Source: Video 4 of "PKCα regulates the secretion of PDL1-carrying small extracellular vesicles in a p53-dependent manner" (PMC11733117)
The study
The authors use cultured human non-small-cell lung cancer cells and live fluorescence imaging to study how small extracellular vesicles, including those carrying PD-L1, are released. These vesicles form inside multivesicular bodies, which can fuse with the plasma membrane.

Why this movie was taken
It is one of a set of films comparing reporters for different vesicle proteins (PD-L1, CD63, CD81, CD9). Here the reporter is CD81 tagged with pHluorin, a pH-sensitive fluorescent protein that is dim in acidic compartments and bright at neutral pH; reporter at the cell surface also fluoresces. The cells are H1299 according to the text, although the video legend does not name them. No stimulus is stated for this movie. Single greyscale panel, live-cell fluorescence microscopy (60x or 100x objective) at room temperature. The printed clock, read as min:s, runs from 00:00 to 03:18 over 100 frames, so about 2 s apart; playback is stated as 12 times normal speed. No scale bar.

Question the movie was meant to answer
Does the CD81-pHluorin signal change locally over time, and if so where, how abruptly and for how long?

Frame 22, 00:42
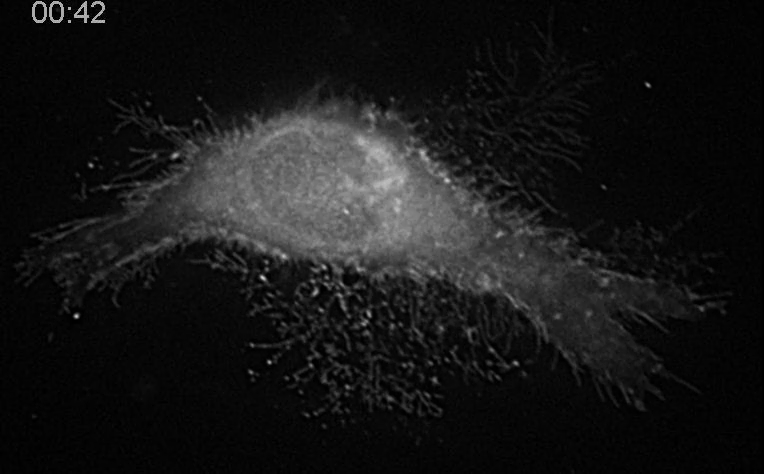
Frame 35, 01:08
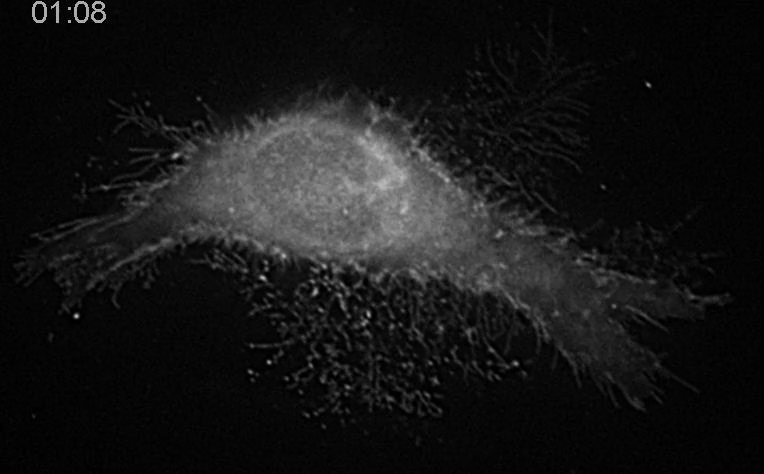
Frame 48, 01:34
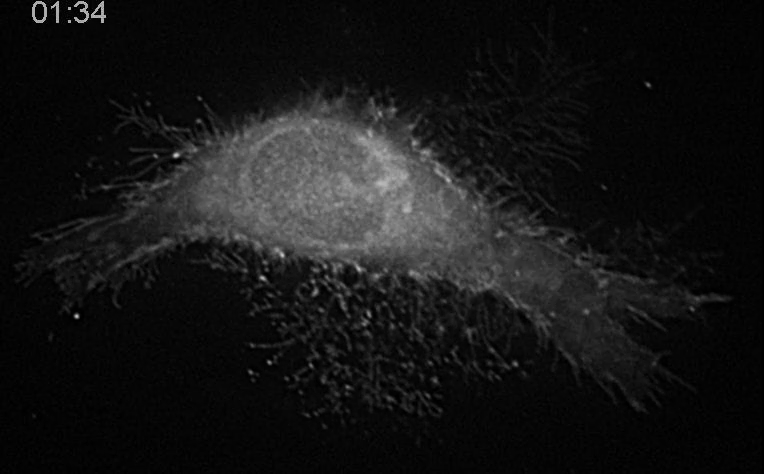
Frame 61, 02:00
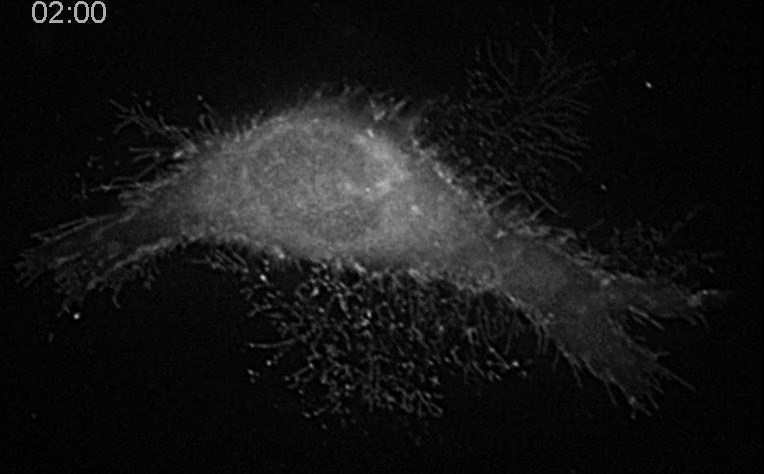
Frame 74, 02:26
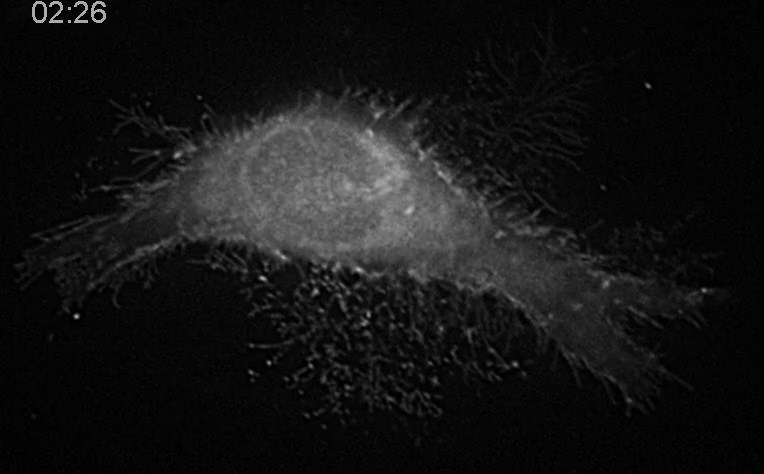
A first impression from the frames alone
CD81 spot switches on within one frame, stays put and fades over about 95 s. The frames show no spot at 00:32, a full-strength spot by 00:34, half brightness near 01:14, a faint remnant, then loss by 02:04-02:14, with no travel. Fibre sharpness was steady across the onset, so refocusing is a poor explanation. One-step unquenching followed by slow decay fits an acidic multivesicular body fusing with the plasma membrane, with much of the CD81 held on retained vesicles or in a cluster. Free membrane protein should disperse much faster. Fusion is an inference: a near-neutral endosome arriving and stopping is still possible. This type of signal is already known from HeLa cells (PMC5839777), so the interest lies in the retention and its cause.

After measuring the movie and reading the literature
Sudden CD81 flash that fades over 90 seconds
In one lung cancer cell a single spot of the exosome protein CD81 lights up within two seconds, stays in place and fades over about a minute and a half, which is the vesicle-release signal that the paper filmed, timed and reported.

Fusion and retention cannot be proved from this film: it has one reporter, no TIRF and no acid test, and I counted one CD81 event in one cell. What can be seen was described correctly by the first reader.

Over the lower right part of the nucleus a CD81-pHluorin spot turns on between 00:32 and 00:34, stays put and is gone by about 02:06. For seventeen frames the site shows only background; the next frame has the spot at full strength. The step is 65 grey levels, against at most 36 at 381 random sites around the nucleus. The signal halves in 42 s and reaches a tenth in 94 s, while the surroundings bleach only about 10%.

Several measurements could have gone against this. The whole image jumps 1.8 pixels exactly at onset. Once the frames are aligned, though, that pair is no more different than others, and fibre texture is unchanged. A true loss of focus at frames 9-13 did not reveal the spot, although it produced stronger brightenings elsewhere. The spot is therefore not the largest change in the film, only the largest at the nucleus outside such disturbances.

Sudden unquenching in place is what is expected when an acidic multivesicular body opens to the outside. Similar abrupt spots appear in four of four other pHluorin films, in 7 of 8 candidates checked by eye, and no fusion-like spot was found in the one calcium-sensor film opened. What holds the CD81 in place is untested. Vesicles kept near the opening is the favoured reading from published work, but up to about 40% of the signal could have spread unseen.

None of this is new. The supplement calls the film a typical CD81 fusion; the text gives a CD81 duration of 102.7 s and Fig. 2g plots 37 events. The second supplement contains only blots. Long CD63 and CD81 signals were reported in HeLa in 2018, where tetherin knockout did not shorten CD63 signals; in MelJuSo cells, tetherin able to dimerise roughly doubled them. CD81 was not tested for this in the passages read.

One detail might be extra: an abrupt end near 02:04. Two of 120 simulated smooth decays looked as abrupt, and it was noticed only afterwards; the plateau I first described is not needed by the fit. It is a lead at most.

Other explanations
(1) Near-neutral endosome arriving from another depth and stopping, about 8%: for, depth uncontrolled; against, full strength in one frame, no approach in plane, fade in place. (2) Stage or focus jump revealing a spot already there, about 2%: for, 1.8 px global jump coincides with onset, and refocusing did fool my detector at frames 9 and 12; against, the registered pair is ordinary and a true focus sweep did not show the spot. (3) Particle landing from the medium, about 2%: not formally excluded at 2 s. (4) For the fade only: bleaching (10%, not the main cause); lateral spread of membrane protein (no halo, weak test); recapture with re-acidification or slow sinking out of focus (untested).

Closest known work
Nearest: the source paper PMC11733117 (opened) reports this very event class with this reporter; my 88-98 s end is close to its mean. Nothing is left as new in onset, place or duration. PMC5839777 Verweij 2018 (opened): HeLa, TIRF; CD63-pHluorin mean 106.55 s, CD81-pHluorin similarly prolonged, CD9 shorter; vesicles sticking to the membrane proposed as cause; tetherin knockout did not change CD63 duration. Differs in cell line and TIRF. PMC12712889 (2025, opened): CD63-pHluorin in MelJuSo lasts 18.99 +/- 8.72 with tetherin able to dimerise, 9.33 +/- 5.18 with a mutant that cannot (units not in the passage, presumably s). PMC5033606 Edgar 2016 (opened): CD63-GFP persists at fusion sites in bafilomycin-treated HeLa. PMC6080937, PMC7190671: seen in search only.

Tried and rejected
Repeated frames and saturation. Jump or focus as cause of onset, by registration, residuals and texture. Bleaching as cause of fade. Spreading halo: nothing resolved, weak test. Time-reversed detector: one hit elsewhere, at (90,165), none at the spot; so abrupt single hits do occur without fusion. Main-movie detector hits at frames 9 and 12 discarded as focus artefacts. My own plateau claim dropped. Automated half-times in other movies (medians 6-20 s) disagree with the long durations in the paper and are not comparable: small unsmoothed window, first crossing, uncurated candidates.

